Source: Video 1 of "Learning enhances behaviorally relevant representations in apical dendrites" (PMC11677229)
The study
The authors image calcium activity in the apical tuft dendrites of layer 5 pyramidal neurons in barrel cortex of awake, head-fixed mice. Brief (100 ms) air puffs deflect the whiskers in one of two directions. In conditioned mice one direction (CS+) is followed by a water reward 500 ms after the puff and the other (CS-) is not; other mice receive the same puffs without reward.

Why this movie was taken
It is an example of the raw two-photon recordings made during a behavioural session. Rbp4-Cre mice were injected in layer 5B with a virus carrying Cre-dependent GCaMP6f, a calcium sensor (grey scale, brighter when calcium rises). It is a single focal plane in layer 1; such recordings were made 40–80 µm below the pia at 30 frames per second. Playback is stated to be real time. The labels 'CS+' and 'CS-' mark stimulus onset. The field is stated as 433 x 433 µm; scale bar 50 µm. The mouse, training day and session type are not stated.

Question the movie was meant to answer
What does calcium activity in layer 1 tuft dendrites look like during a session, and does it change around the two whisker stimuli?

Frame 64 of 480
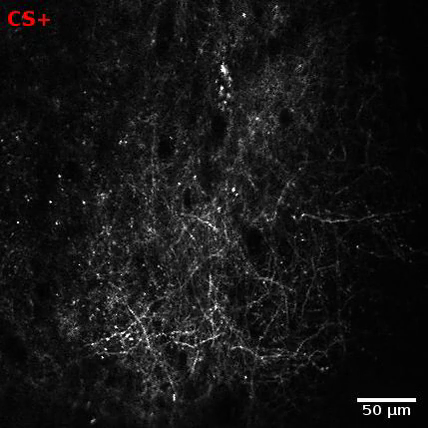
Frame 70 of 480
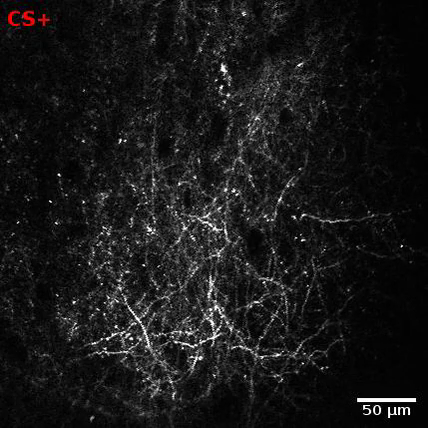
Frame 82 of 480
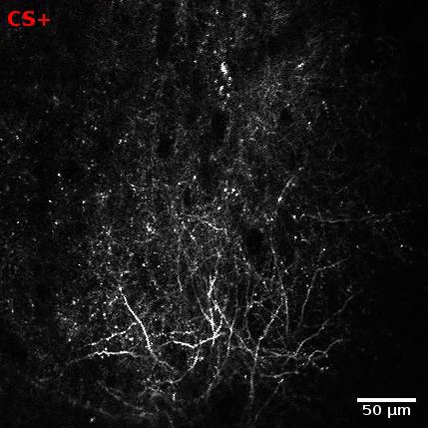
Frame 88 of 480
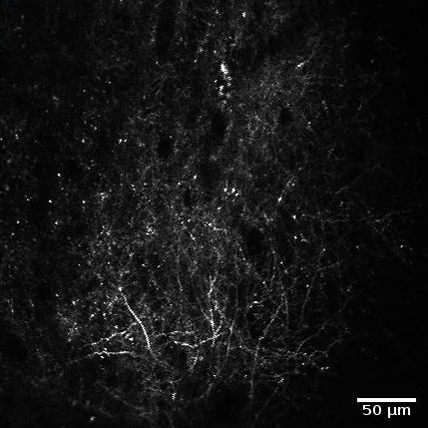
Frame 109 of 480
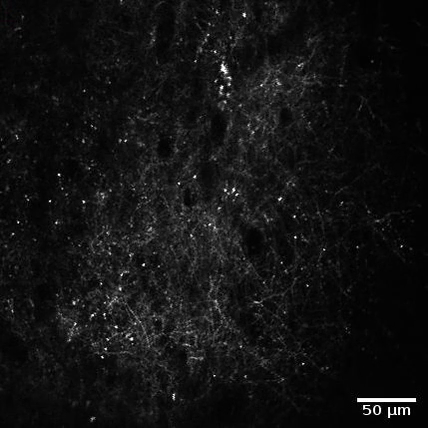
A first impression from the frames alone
A constant core of branches joins all four broad events, while the other members change. Frames show the oblique dendrite, its horizontal neighbour, the steep lower-central pair and a steep process below the large gap bright in all four broad events (about frames 70-82, 151-164, 328-343, 373). Other sets are event-specific: the horizontal edge process, central forks and lower crossing branches around CS+; the fan, the curved branch under the small gap and the upper diagonal around CS- and in the event after it; the upper edge fork in the event after CS+. Inference: a few neurons may report a shared state (whisking, arousal, global layer 1 drive) in every broad event, while the variable sets carry any stimulus or context information. Averaging over the field would then hide direction coding behind the core. Alternatively, the core may simply have more sensor or lie best in focus.

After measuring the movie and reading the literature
The constant core is probably one neuron's tuft
Nine traced branches that light up in all four bright episodes of this movie look like the arbor of one, or perhaps two, cortical neurons responding to both whisker stimuli and also firing at other times, a pattern the source paper already shows in example tufts.

What cannot be tested comes first. This movie has four broad episodes, no behaviour trace and no depth information, so neither the shared-state idea nor the identity of any cell can be settled.

The first reader saw branches that light in every broad event and proposed a few neurons reporting a shared state. The branches are real. Nine of nine core regions rise in four of four episodes and none of thirteen other traced regions does, though I chose regions and threshold after looking. One lower crossing branch comes close, with three of four. Some described sets need correction: the 'CS+' edge process is equally bright in the CS- episode, and the lower crossing branches fire before the stimulus too. Lateral drift is negligible, and branches of similar resting brightness stay dark in two episodes, so sensor level or focus alone is unlikely.

What is the core? Everything bright in all four episodes forms one fan rising from below the image edge. Its branches follow each other more closely than they follow the fan group after CS-, as expected for branches of one layer 5 tuft, whose siblings correlated at about 0.92 in Francioni et al.. I infer one tuft, or perhaps two. Against exactly one, four bright regions keep equal amplitude while five dim ones roughly double between event 2 and CS-, clipping does not fully explain this, and the two subsets correlate slightly less with each other than within themselves in all four episodes. A regression split did not yield two separate arbors. Nine branches are therefore not nine independent witnesses.

A signal joining every population wave should also appear near frame 350, when other branches peak; the core only decays there. The core supplies 22-37% of the extra light from 5.5% of pixels, and the rest of the field still shows all four episodes. It is conspicuous without dominating the average.

The movie probably joins two eight-second trials at frame 240/241: the largest of 61 quiet-period steps is there, and labels are 240 frames apart. Each image is shown three times. A whole-movie step detector did not single out the join. The four episodes are then two from each of two trials.

The paper already shows the ordinary version: an example tuft active at CS+, between stimuli and at CS- (Fig 2c), and another responding to each stimulus shown (Fig 6a). Video 2 showed no comparable tuft (0 of 1, a weak test). What remains is a description of one movie.

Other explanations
1. More than two neurons reporting a shared state (whisking, arousal, layer 1 drive): about 10%; untested, no behaviour trace. For: 2 of the 4 episodes do not follow a label directly. Against: one fan-like map and close kinetics; the core does not join the rise near frame 350 (1 such rise). In the paper whisking and licking explain tuft calcium weakly on average, though Fig 6a tuft 3 follows whisking. A single tuft driven by state is not excluded.
2. More sensor or better focus as the whole cause: under 5%. Fan-left, curved branch and central fork have baselines of 15-17 (core 3-21) and reach 60-110 in CS-, but 3-11 in CS+ and event 2. Lateral shift <=0.1 px; axial movement not measured.
3. Selection by brightness: contributes. The core gives 25%, 29%, 22% and 37% of the excess light in the four episodes from 5.5% of pixels; non-core pixels still rise in 4 of 4.
4. Chance run of an active unselective tuft: compatible with the best explanation; four episodes cannot exclude it.

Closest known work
Nearest: PMC11677229 (source; passages and figures opened). Same: tuft-wide events, selective and unselective tufts, an example tuft active at both stimuli and between them. Differs: no core-participation analysis found. Left as new: only the description of this one movie's nine branches and the join.
PMC6974354 (Francioni 2019; passages opened): sibling branches of one L5 tuft correlate about 0.92, about 3% branch-specific events. Differs: V1, cells reconstructed.
PMC7001879 (barrel cortex layer 1, reward task; passages opened): tuft-wide events in and between trials; warns one arbor may be two synchronised neurons. Differs: pole task, reward tracking.
PMC13171287 (choristers/soloists, macaque; search opening only, a check, not opened): strongly and weakly population-coupled cells, in spikes.

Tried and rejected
Pixel overlap in all four episodes (3.7% vs 0.12% for independent pixels): not evidence for several cells, since pixels in a branch are not independent. Display clipping as the full cause of the amplitude split: not enough. One sharp convergence point: misses up to 34 px. Splitting the core into two arbors by regression: interleaved maps, no clean separation. Comparing core onset after the two stimuli (65 for CS+; 314-317 for CS-, i.e. 7 and 16-19 frames after label onset): dropped, one trial each with 3-frame sampling and possible temporal smoothing. Reading event 2 as the paper's late CS+ peak: unresolved; half-rise 147-151, about 3 s after the label.

